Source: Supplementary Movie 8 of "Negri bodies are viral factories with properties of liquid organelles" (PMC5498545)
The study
Rabies virus forms inclusions called Negri bodies in the host-cell cytoplasm, where viral transcription and replication take place. The authors film living infected cells to study the physical nature of these inclusions, the behaviour of viral ribonucleoproteins (RNPs: viral RNA with N, P and L proteins), and the role of the cytoskeleton.

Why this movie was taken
It belongs to the live imaging of Negri bodies and RNPs; no drug treatment is stated for it. BSR cells (a BHK-21 hamster kidney clone) are infected with rCVSN2C-P-mCherry, a recombinant virus whose P protein is fused to mCherry. The single greyscale panel shows P-mCherry (white). The paper calls the larger inclusions Negri bodies and says the small dots probably are condensed RNPs. Epifluorescence, 63x oil objective, 37 °C. The printed clock gives time post-infection, 20:00:00 to 20:02:00 (h:min:s); 121 frames, about 1 s apart. Scale bar 15 µm.

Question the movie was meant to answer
How do the P-mCherry-labelled structures, large and small, behave in the cytoplasm over two minutes: does their position, shape or number change?

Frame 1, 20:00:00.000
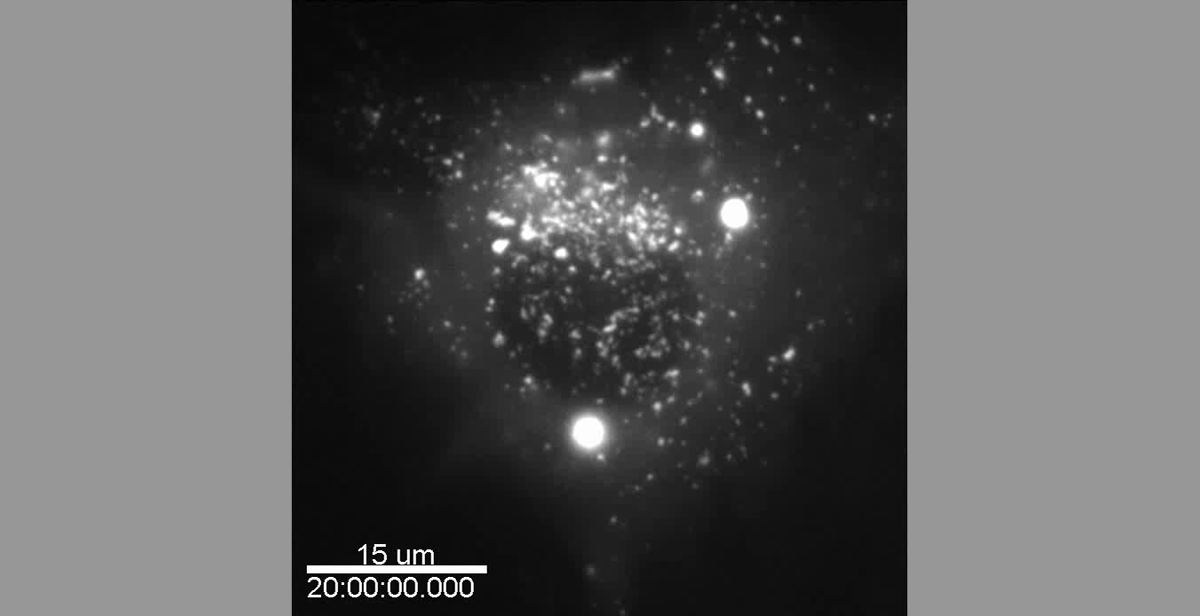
At 20 h post-infection, rabies virus has divided its P protein in this hamster cell among a few large inclusions, hundreds of small particles and a dilute cytoplasmic pool. P tethers the polymerase L to the N-coated RNA and keeps new N soluble until it encapsidates RNA, so P-mCherry marks both the factories and, probably, the RNPs they make. Two Negri bodies about 2.5 µm wide, and a smaller one near 1 µm, lie in the cytoplasm around the nucleus. Their smooth, round outlines are what surface tension would give a liquid condensate, though a single frame cannot prove fluidity, and saturation may hide internal structure.

The nucleus is the dim oval, since the diffuse P stays mostly cytoplasmic; the dots across it probably lie above or below it, because epifluorescence collects light from several depths. The small dots, probably condensed RNPs, crowd against one side of the nucleus, with irregular clumps among them, and thin out toward the periphery. That crowding may reflect the microtubule-organising centre or Golgi region, but neither is labelled.

Other work shows that rhabdovirus RNPs can travel along microtubules. The next two minutes test whether the dots are transported or merely jiggle, and whether the large bodies move, deform, fuse or shed particles.

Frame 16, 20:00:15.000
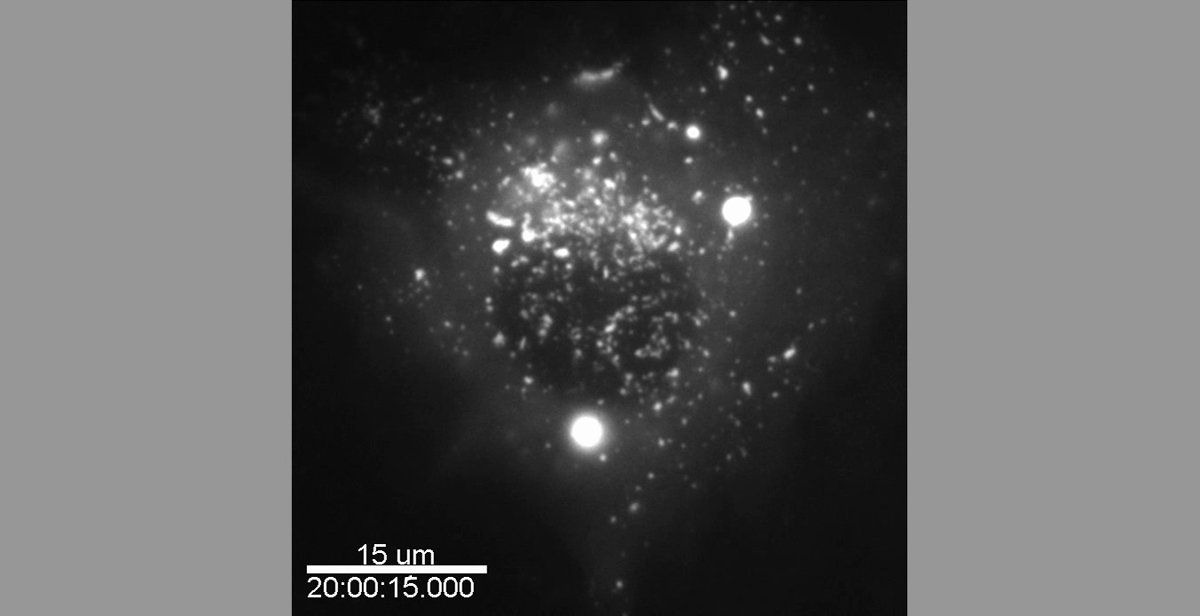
Over these 15 s the viral particles split by behaviour: most stay locally confined while a few probably travel along the cytoskeleton. The dots over and beside the nucleus largely keep their arrangement, as expected if they are tethered or held by the crowded cytoplasm.

Two different particles run in the cell's tapering end. One moves outward about 3 µm in the first 2 s and then nearly stops close to the tip. A second, brighter one waits below the nucleus until 5 s, then heads toward the tapering end: it covers about 4 µm by 10 s, pauses for 2 s, and covers another 3 to 3.5 µm by 15 s. Speeds of about 1 µm/s with a persistent direction fit motor transport along microtubules better than diffusion, and the pause suggests motors letting go and rebinding.

The Negri bodies stay round and separate. The smallest and the one beside the nucleus shift 0.3 to 0.4 µm, while the lower one hardly moves; cytoplasmic drag or slow cell movement could explain this. Small dots lie against the beside-nucleus body, but contact, fusion and shedding cannot be told apart from overlap in depth. Near the smallest body, an irregular clump has become a curved streak, so some clumps are deformable or are dots regrouping.

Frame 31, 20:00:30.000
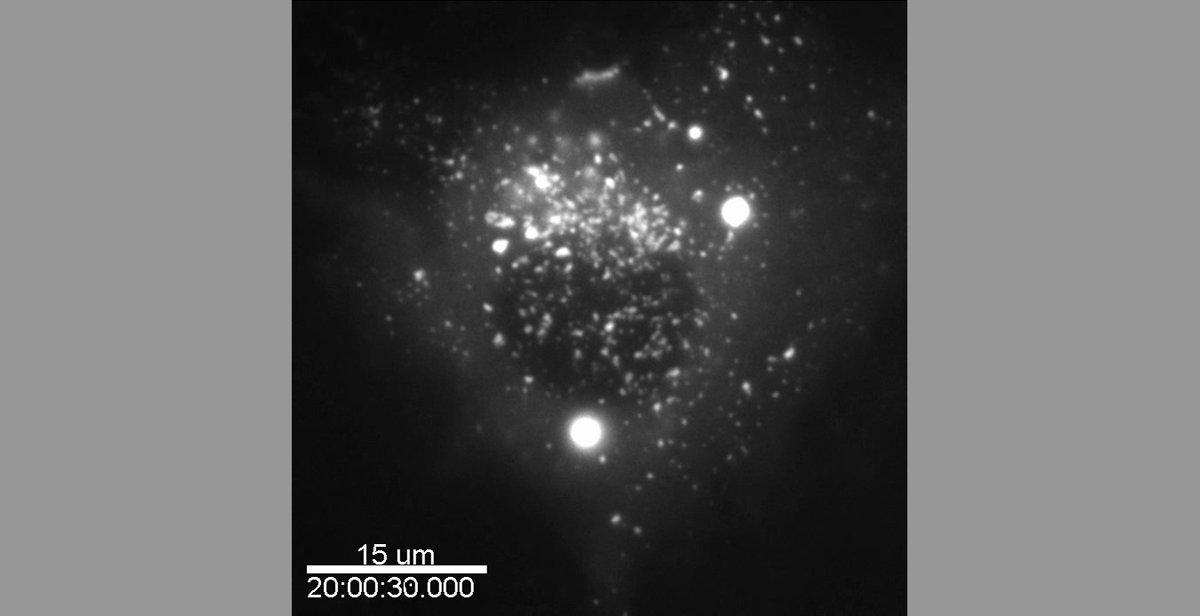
The viral particles' traffic in the tapering end is bidirectional. The particle that ran out to near the tip in the first 2 s stays there, creeping back less than 1 µm, until 21 s. It then runs back toward the nucleus, covering about 4.3 µm in 3 s before nearly stopping. A long pause followed by a reversal at about 1.4 µm/s suggests opposing motors, perhaps kinesin and dynein, sharing one RNP cargo, although no motor or microtubule is labelled.

The brighter particle that had arrived at 15 s now moves only about 1.2 µm in 10 s, until it meets a nearly stationary dot at about 26 s. The two then stay together as one spot, so they may have attached, though overlap at different depths is not excluded.

The Negri bodies stay round and shift by no more than about 0.2 µm, so transport acts on the particles while the large factories stay nearly in place.

At the nucleus's edge, a rod-like clump opens into a loop around 20 to 22 s while an angular neighbour becomes compact. The streak near the smallest body stays elongated, with separate dots on either side of it.

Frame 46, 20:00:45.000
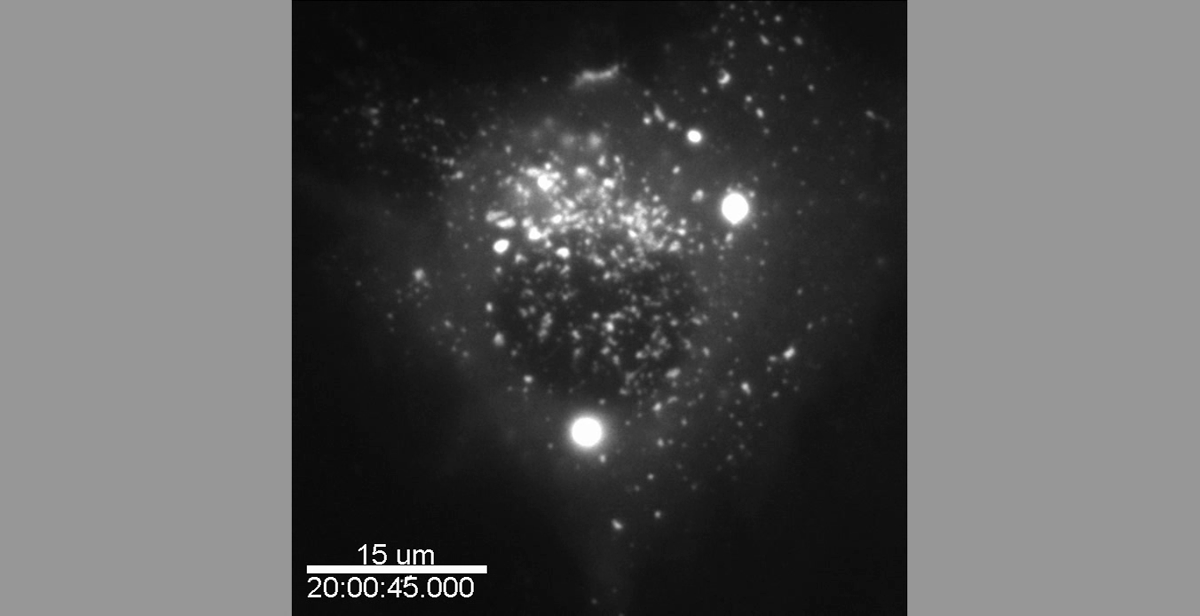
Transport continues, both in the tapering end and along the cell's flank. The particle that ran back from the tip moves about 2.5 µm toward the flank by 36 s, slips back about 1.2 µm by 39 s, then moves forward again by 0.7 µm. At about 0.4 µm/s with changes of direction, this fits motors engaging intermittently, though a loosely tethered particle in moving cytoplasm could look similar. Its neighbours that met at 26 s remain together.

Meanwhile a faint particle follows the cell's flank inward toward the tapering end, about 15 µm between 31 and 44 s, at a little over 1 µm/s, then stops. So small a particle moving so far in one direction is probably motor cargo. At the nucleus's rim another covers about 6 µm between 32 and 40 s, toward the perinuclear crowd, although most dots over the nucleus keep their arrangement.

The beside-nucleus Negri body drifts about 0.3 µm and carries a small bulge on its lower edge, clearest around 38 to 42 s. A particle touching, merging with or leaving a fluid body could produce this, but so could a dot passing above or below it. The smallest body shifts about 0.3 µm, the lower one barely moves, and all three remain separate.

The loop at the nucleus's edge now resolves into two elongated clumps, so it was probably neighbouring clumps regrouping.

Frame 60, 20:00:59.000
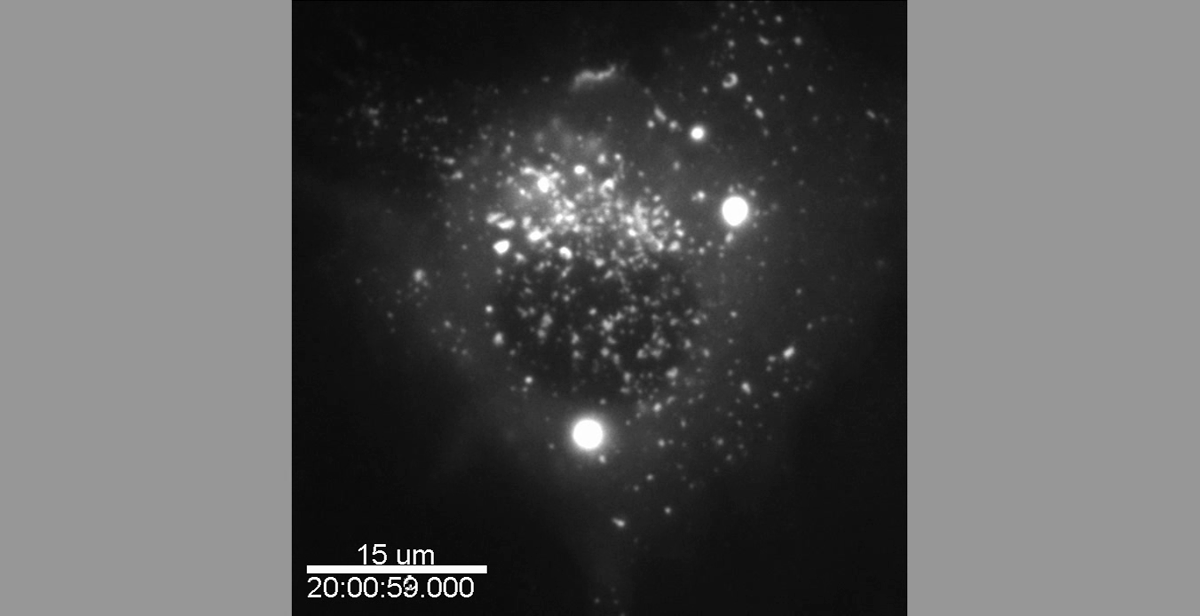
The fastest transport so far appears: a faint viral particle leaves the tapering end at about 50 s, passes the particles there, and runs along the cell's flank for some 20 µm by 59 s, still moving. Its mean speed of about 2.5 µm/s and smooth path fit motor transport on a microtubule far better than diffusion. Because it is faint, it may carry less P than the brighter dots, and it overlaps them for a second or two on the way.

The brighter particle in the tapering end keeps stalling and reversing. It slips about half a micrometre back by 54 s, then jumps about 1.4 µm toward the flank between 56 and 58 s. Most particles over the nucleus only jiggle or shift slightly, so transport involves a minority at any moment.

The beside-nucleus Negri body stays tapered on its lower side until about 52 s, then looks a little rounder by 59 s. A fluid body absorbing a small particle would relax this way under surface tension, but a particle slipping out of line with its edge would look the same. The bodies shift by only 0.2 to 0.4 µm and do not fuse.

Beyond the smallest body, a compact particle or clump shifts about half a micrometre and curls into a hook, so it may be flexible, or be several RNPs regrouping.

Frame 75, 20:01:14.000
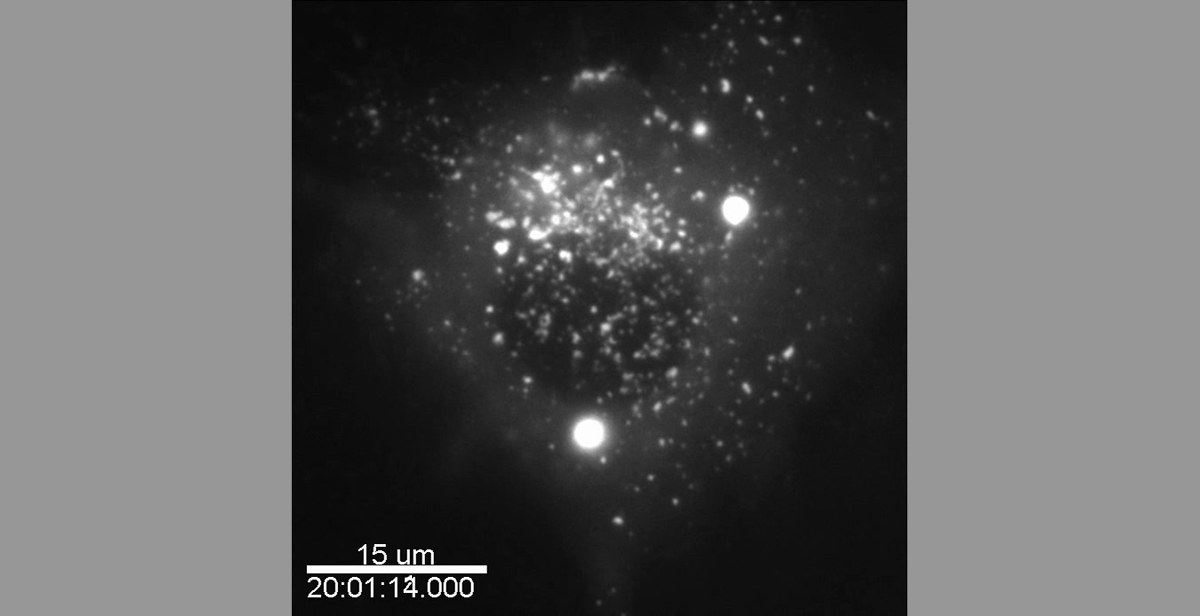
The faint viral particle running along the cell's flank keeps going, covering about another 10 µm at more than 3 µm/s before it is lost at 62 to 63 s. It has then travelled close to 30 µm in about 12 s, a distance a small particle in crowded cytoplasm would hardly cover without motors. Around 73 s a faint particle comes back inward along the same line, so the flank probably holds a track that carries cargo both ways.

The brighter particle in the tapering end is nearly still until about 72 s, then moves roughly 1 µm toward the flank and nucleus by 74 s. This stop-and-go motion again fits brief motor engagement.

The Negri bodies remain separate. The beside-nucleus body hardly moves, but its lower side is tapered again from about 66 s and stays so at 74 s. A particle repeatedly touching the body, or lining up with its edge at another depth, fits this better than one absorbed by it, and a small elongated dot does persist just below. The smallest body drifts about 0.4 µm and looks dimmer by 74 s, probably because it is leaving the focal plane rather than losing P.

The hook beyond the smallest body closes into a compact, slightly elongated clump by about 69 s. It may have folded, rotated or regrouped.

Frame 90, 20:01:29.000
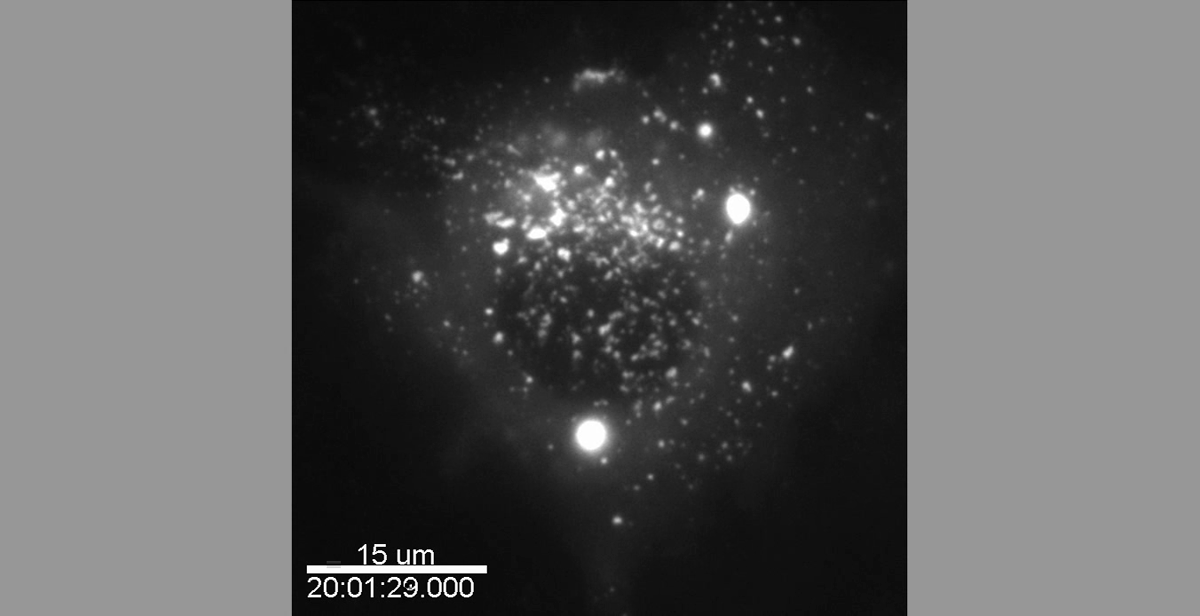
The Negri body beside the nucleus now deforms, the clearest sign so far that a factory is soft. Nearly round at 74 s, it starts to lengthen at about 77 s along the axis of its lower taper while narrowing across; by 87 s it is pointed at both ends and about 1.35 times longer than wide, and at 89 s it is still oval. Overlapping particles could lengthen its outline but would not narrow it. A fluid body stretched by cytoplasmic flow, a tether or motor pulling would behave this way, though rotation of an already elongated body is possible. The lower body stays round, so the force is probably local.

A faint particle on the cell's flank clearly reverses. It runs inward about 4.5 µm by 76 s, pauses for 3 s, then runs back out some 17 µm by 86 s at about 2.4 µm/s, as expected of cargo that can engage motors of opposite polarity.

The brighter particle from the tapering end extends its run by nearly 4 µm toward the flank and nucleus, stopping at about 80 s close to where another particle had waited at the start of the movie. The pair it left behind hardly moves.

The clump beyond the smallest body drifts about 0.9 µm, elongates and becomes angular, so it is still reorganising.

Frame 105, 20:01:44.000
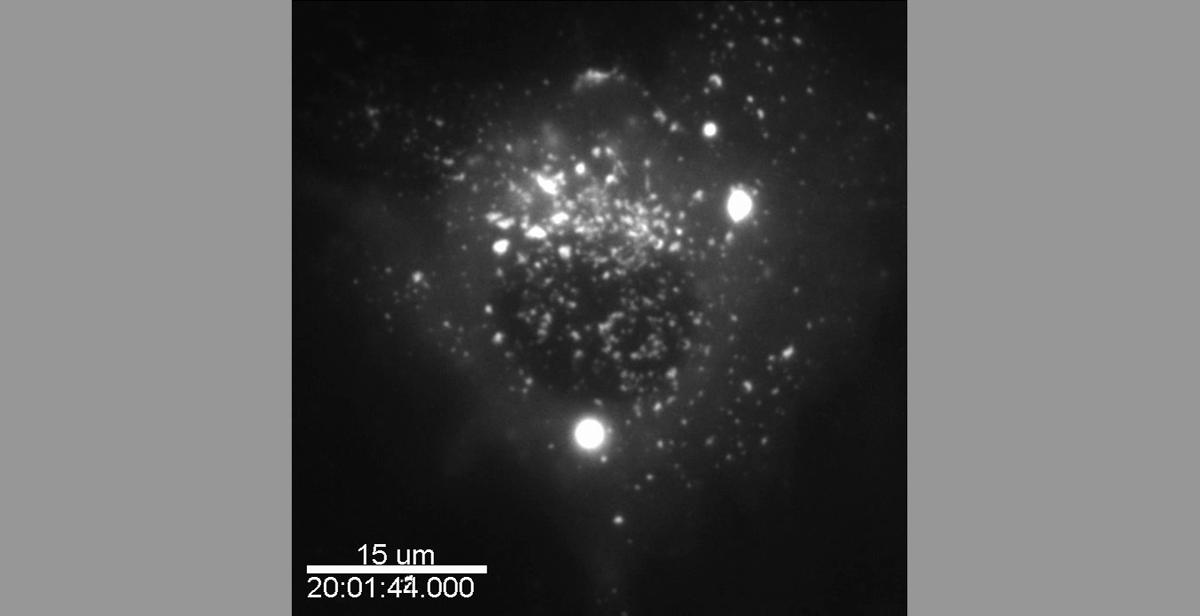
The Negri body beside the nucleus keeps changing shape without dividing or fusing, which supports a soft, deformable factory. It eases back part of the way toward round, its length falling from about 1.27 to 1.2 times its width by 96 s while it keeps its lower taper, then lengthens again to about 1.3 by 104 s and looks pointed at both ends. A liquid droplet free of outside force should relax to a sphere, so the incomplete recovery suggests a continuing local pull, attachment or flow. Rotation or an unresolved attached particle could still contribute. The lower body stays round and nearly still.

The smallest body drifts about 0.4 µm and regains a sharper, brighter core, supporting the earlier view that it dimmed by leaving focus rather than by losing P.

The particle that had left the tapering end creeps about 1.7 µm toward the nucleus by 94 s and stops. Next to it, a second particle suddenly moves about 3 µm out to the cell's flank between 98 and 103 s, again a stop-and-go pattern. The pair left in the tapering end barely moves.

At the nucleus's edge, an upright clump becomes a flatter one by about 96 s and stays so, by turning or by regrouping of its particles. The clump beyond the smallest body curls into a hook again, so its changes in shape are probably reversible.

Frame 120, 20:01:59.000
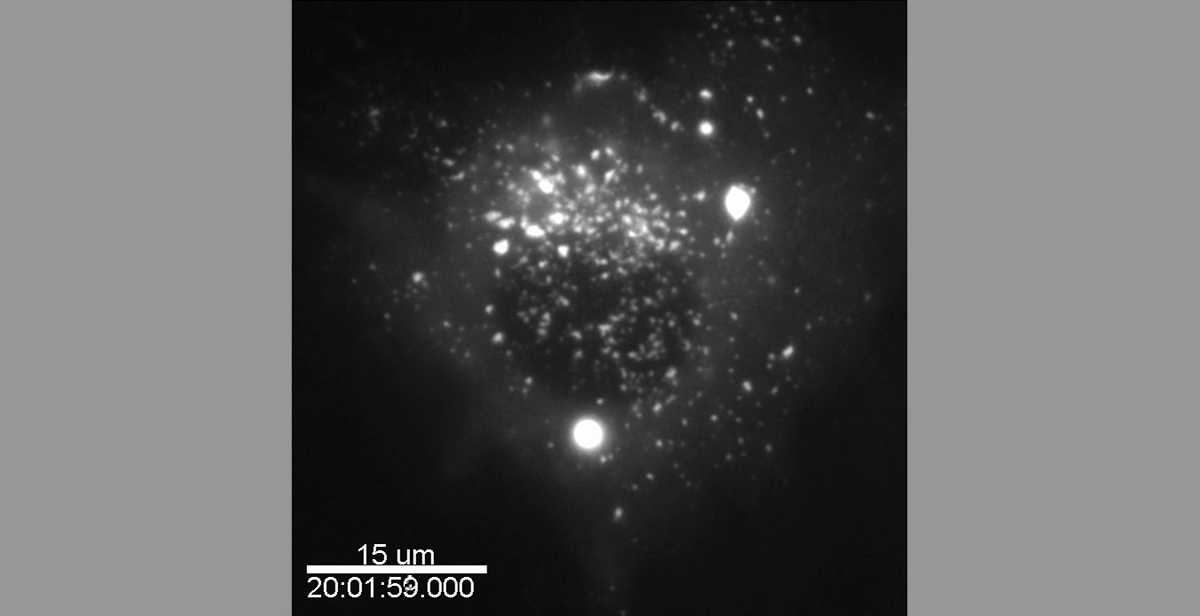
The clump beyond the smallest body now changes position as well as shape. It stays hooked until about 52 s past the last minute mark, then compacts and moves roughly 1.3 µm toward that body by 59 s without touching it. Moving about 0.2 µm/s, it could be pulled intermittently along the cytoskeleton, or be rotating and regrouping in moving cytoplasm.

At the border of the perinuclear crowd, a thin P-positive strand about 2 µm long joins a dot to the crowd from 44 s past the minute. At 51 to 52 s it lets go of the crowd and swings round as a short tail on the dot. It may be an RNP pulled out straight, or a chain of small particles on a filament.

The Negri body beside the nucleus stays elongated, about 1.3 times longer than wide, and pointed at both ends throughout. It has not relaxed to a sphere, which favours a persistent local pull or attachment, though adhering particles may still contribute. The lower body remains round even as a small particle passes down along its edge, with no fusion seen.

At the nucleus's edge, one elongated clump resolves into two bright spots by 59 s, by separation or by turning. The pair of particles in the tapering end slips about half a micrometre toward the nucleus after 54 s.

Across the two minutes, the three large bodies neither fuse nor divide and shift only slightly, while the small particles jiggle, regroup and occasionally run.

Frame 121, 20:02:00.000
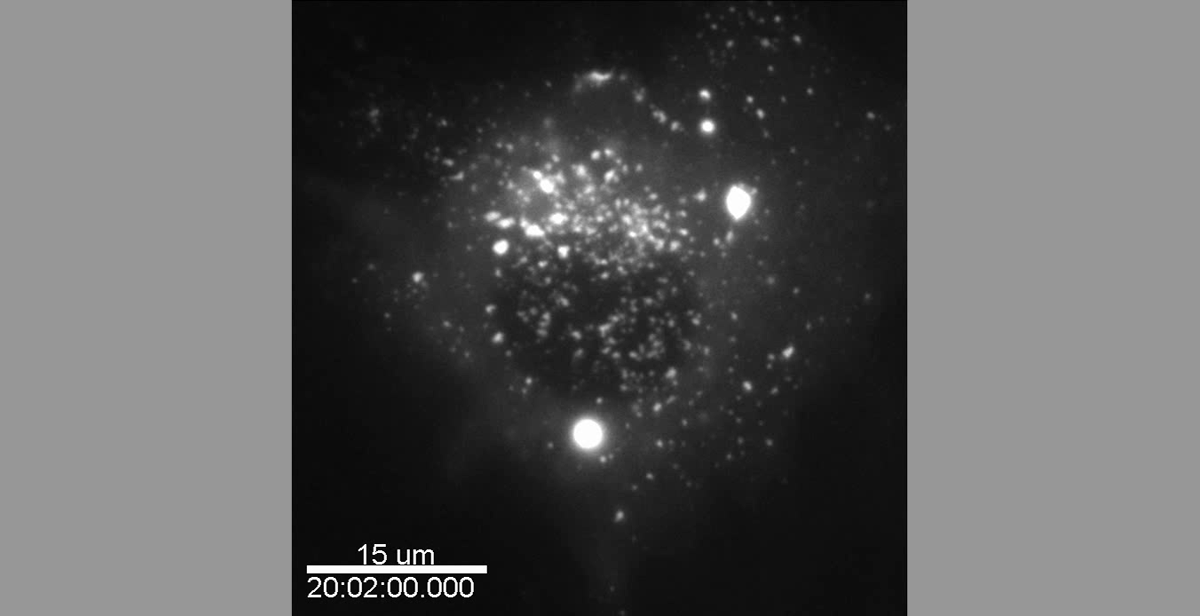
The infected cell shows no new event in this final second. The viral particles over the nucleus keep almost the same arrangement, so whatever confines them, tethering or crowded cytoplasm, holds most of them nearly still on this timescale. The smallest body and the particle in the tapering end shift by only about 0.2 µm, no more than ordinary jiggle, and the clump that had approached the smallest body stops short of it.

The Negri body beside the nucleus remains pointed at both ends, with small dots still at its margin, while the lower one stays round. A small, low-viscosity droplet would usually round up within seconds once released, so this body is probably still being pulled or held, or is too viscous to relax quickly; attached particles could also distort its outline. Its changing shape supports deformability, but without a fusion or relaxation to follow, this movie alone does not prove that the factories are liquid.

